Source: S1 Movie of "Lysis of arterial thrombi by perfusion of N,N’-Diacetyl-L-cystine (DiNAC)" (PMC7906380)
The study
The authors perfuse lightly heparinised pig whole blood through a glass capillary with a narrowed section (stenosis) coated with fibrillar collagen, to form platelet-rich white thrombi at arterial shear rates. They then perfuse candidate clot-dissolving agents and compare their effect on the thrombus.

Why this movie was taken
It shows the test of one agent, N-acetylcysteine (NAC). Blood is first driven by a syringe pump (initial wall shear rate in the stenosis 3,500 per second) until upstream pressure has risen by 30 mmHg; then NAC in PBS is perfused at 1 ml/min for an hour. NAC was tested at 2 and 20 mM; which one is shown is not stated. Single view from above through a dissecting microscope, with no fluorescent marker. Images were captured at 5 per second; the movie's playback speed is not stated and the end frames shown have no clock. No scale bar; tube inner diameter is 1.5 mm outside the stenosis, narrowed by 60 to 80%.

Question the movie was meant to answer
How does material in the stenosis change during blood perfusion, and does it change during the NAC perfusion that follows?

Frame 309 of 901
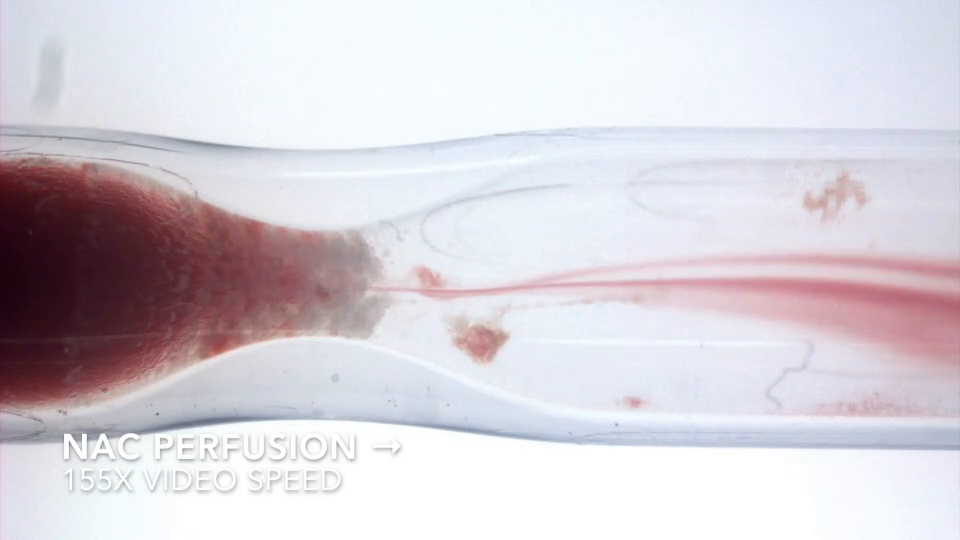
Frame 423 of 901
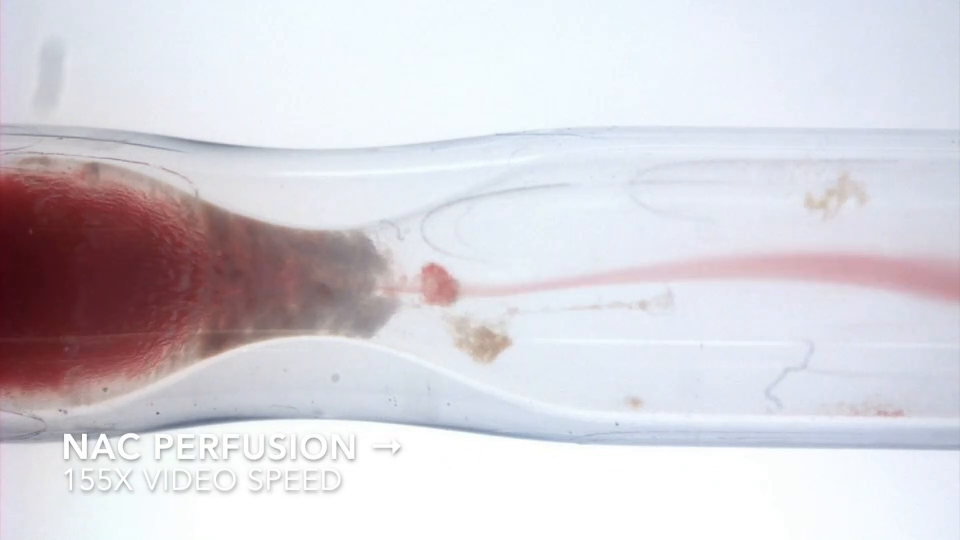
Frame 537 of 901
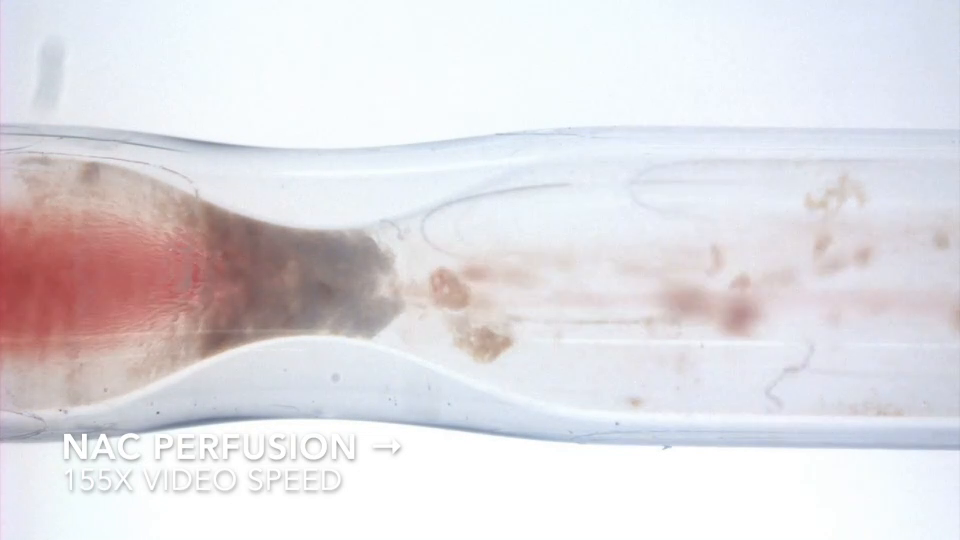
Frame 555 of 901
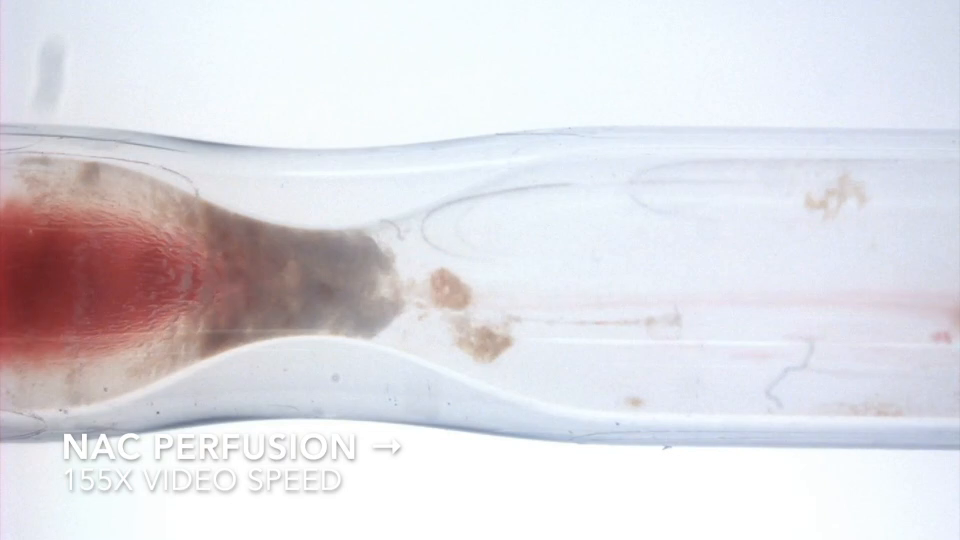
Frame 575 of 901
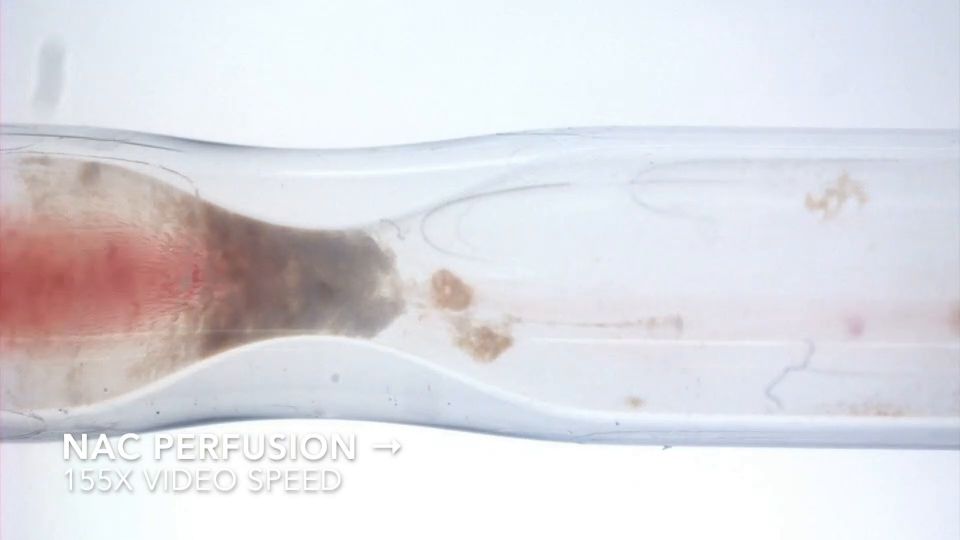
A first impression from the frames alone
Retained deposits turn from red to tan or brown one by one, while newly passing blood stays red. Seen: the downstream wall aggregate is red at 283 and tan by 309-335. The lower exit clump follows by about 335. The upper exit clump appears red at about 335 and turns tan only by about 489-515. The core goes from red-tinged to opaque grey-brown. Streams and clumps passing at 423, 618, 711 and 798 are still red, so lighting does not explain the shift. Each deposit seems to change colour according to how long it has been bathed. Established: haemoglobin browns when oxidised to methaemoglobin or denatured by acid to haematin, and free NAC is an acid. Inference: the perfusate may chemically alter trapped haemoglobin. If it was not neutralised, it could also denature or 'fix' the plug, which would mask any cutting of VWF disulfides. The earlier summary says the PBS core pales instead of browning. Simple loss of red cells, exposing tan platelet material, could explain the small aggregates but less easily the core, which stays opaque.

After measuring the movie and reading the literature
Trapped blood turns brown during strong NAC perfusion
In one film of NAC washing past a clot in a glass tube, four of four tracked leftover clumps turned from red to brown or tan while passing blood stayed red; an acidic, unneutralised solution is the likeliest cause but its acidity was never reported or tested.

The tests that would prove the cause (NAC pH, absorption spectra, acid PBS, neutralised NAC) cannot be run from these files. What follows separates what is seen from what is inferred.

Seen. When NAC replaced blood, clumps stayed stuck downstream of the plug, at first the colour of flowing blood. Four of four tracked clumps changed to tan or brown. Three did so almost together, with half-change at frames 309-315, and held that colour for more than 400 frames. The fourth, lodged in the red jet leaving the throat, changed at about 473 as the jet faded. Blood in the same frames stayed red, so lighting is not the cause. Some later emboli were dark and grey, so the first reader's 'passing blood stays red' needs that exception.

Losing red cells should lower red and green absorbance in blood's proportions. In three of three masked clumps green absorbance roughly halved while red stayed level or rose slightly (lower clump green 0.368 to 0.185, red 0.091 to 0.104). PBS patches mostly faded without browning (inlet R/G 0.22 to 0.21). But the margin is small, and the abciximab control moved part of the way in the same direction (R/G 0.47 to 0.67), with signs of baseline drift. By eye, none of the five other movies browned; only PBS is a strong control.

Inferred. Fig 2D shows the same plug and clumps, labelled 20 mM NAC. The paper reports acid 20 mM DiNAC (pH about 2) and neutralised it, but gives no NAC pH. A buffer calculation gives about pH 3.2 for 20 mM NAC and 7.0 for 2 mM. Haemoglobin browns at such acidity, by established chemistry. I put this at 60%; thiol chemistry without acid and red-cell loss are the main rivals.

Whether acid also stiffened the plug is speculative (28%). For it: 20 mM NAC plugs averaged about 1.13 of starting area (five replicates), and acidic DiNAC was erratic until neutralised. Against it: acidic DiNAC lysed some plugs quickly, the calculated-neutral 2 mM NAC core also went dark, and 2 mM NAC failed where 2 mM DiNAC worked. The paper's main conclusion therefore stands without the 20 mM arm.

NAC acidity is a recognised confound in biofilm work. I found no report of it for thrombi, in open titles and abstracts only. This is known chemistry, probably, in a new setting.

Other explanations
1. Wash-out of red cells exposing tan platelet material: sole cause 15%, a likely contributor. For: green OD halves; abciximab R/G rises 0.47 to 0.67 with green falling 0.34 to 0.28; inlet-wall red OD falls. Against: red OD does not fall in 3 of 3 masked deposits, and they start with blood's colour.
2. Thiol/redox change of haemoglobin by NAC at near-neutral pH: 17%. For: grey 2 mM NAC core and grey-brown patches. Against: 20 mM should be acid. RGB cannot separate met-, acid- and sulph-haemoglobin.
3. Packing or turbidity: 5% as sole cause of browning; probably important for core opacity, as the 2 mM core also darkens.
4. Lighting, white balance or overlay: under 2%; red blood and brown deposits share frames.
5. Ageing alone: about 2%; PBS, ADAMTS13 and abciximab deposits still look reddish at the end.

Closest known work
Nearest opened: PMC7906380 (source). Same: prints the brown end frame and acid DiNAC. Differs: does not time the colour change, link it to acid or give NAC pH. Left as new: the timing, the absorbance evidence against simple loss in 3 deposits, and the suggestion that the 20 mM NAC arm was acid.
PMC13634462 (opened in passages): review of NAC on bacterial biofilms; intrinsic-acidic and neutralised NAC are not interchangeable. Same confound, no blood or clots.
PMC9598195 (opened in passages): NAC and other thiols react with hemin to form adducts; a NAC-haem route without acid, supporting rival 2; no thrombus.
PMC11853094 (abstract only): haematin activates platelets. PMC10784280 (abstract only): NAC with rtPA in stroke.
De Lizarrondo and colleagues on NAC thrombolysis, cited by the paper, was not found by search and not checked. Searches cover PMC titles and abstracts only.

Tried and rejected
Simple red-cell loss as sole cause: the component lost from 3 of 3 masked deposits has R/G about 0 or negative against about 0.25 for blood; not run on the upper clump.
'One by one by age': three of four change together.
Core opacity as evidence of acid: rejected, the 2 mM core darkens too.
Results against or weak: abciximab R/G 0.47 to 0.67, red OD 0.16 to 0.19, and grey exit area red OD 0.21 to 0.25, suggesting baseline drift; ADAMTS13 R/G 0.52 to 0.53 but B/G 1.02 to 1.16; PBS streaks R/G up slightly (0.21 to 0.24, 0.28 to 0.37); PBS B/G falls with the blue background, so it is not used as a control for B/G. PBS patches were shifted by cross-correlation, not tracked. tPA early window and NAC frames before about 255 are contaminated by blood.

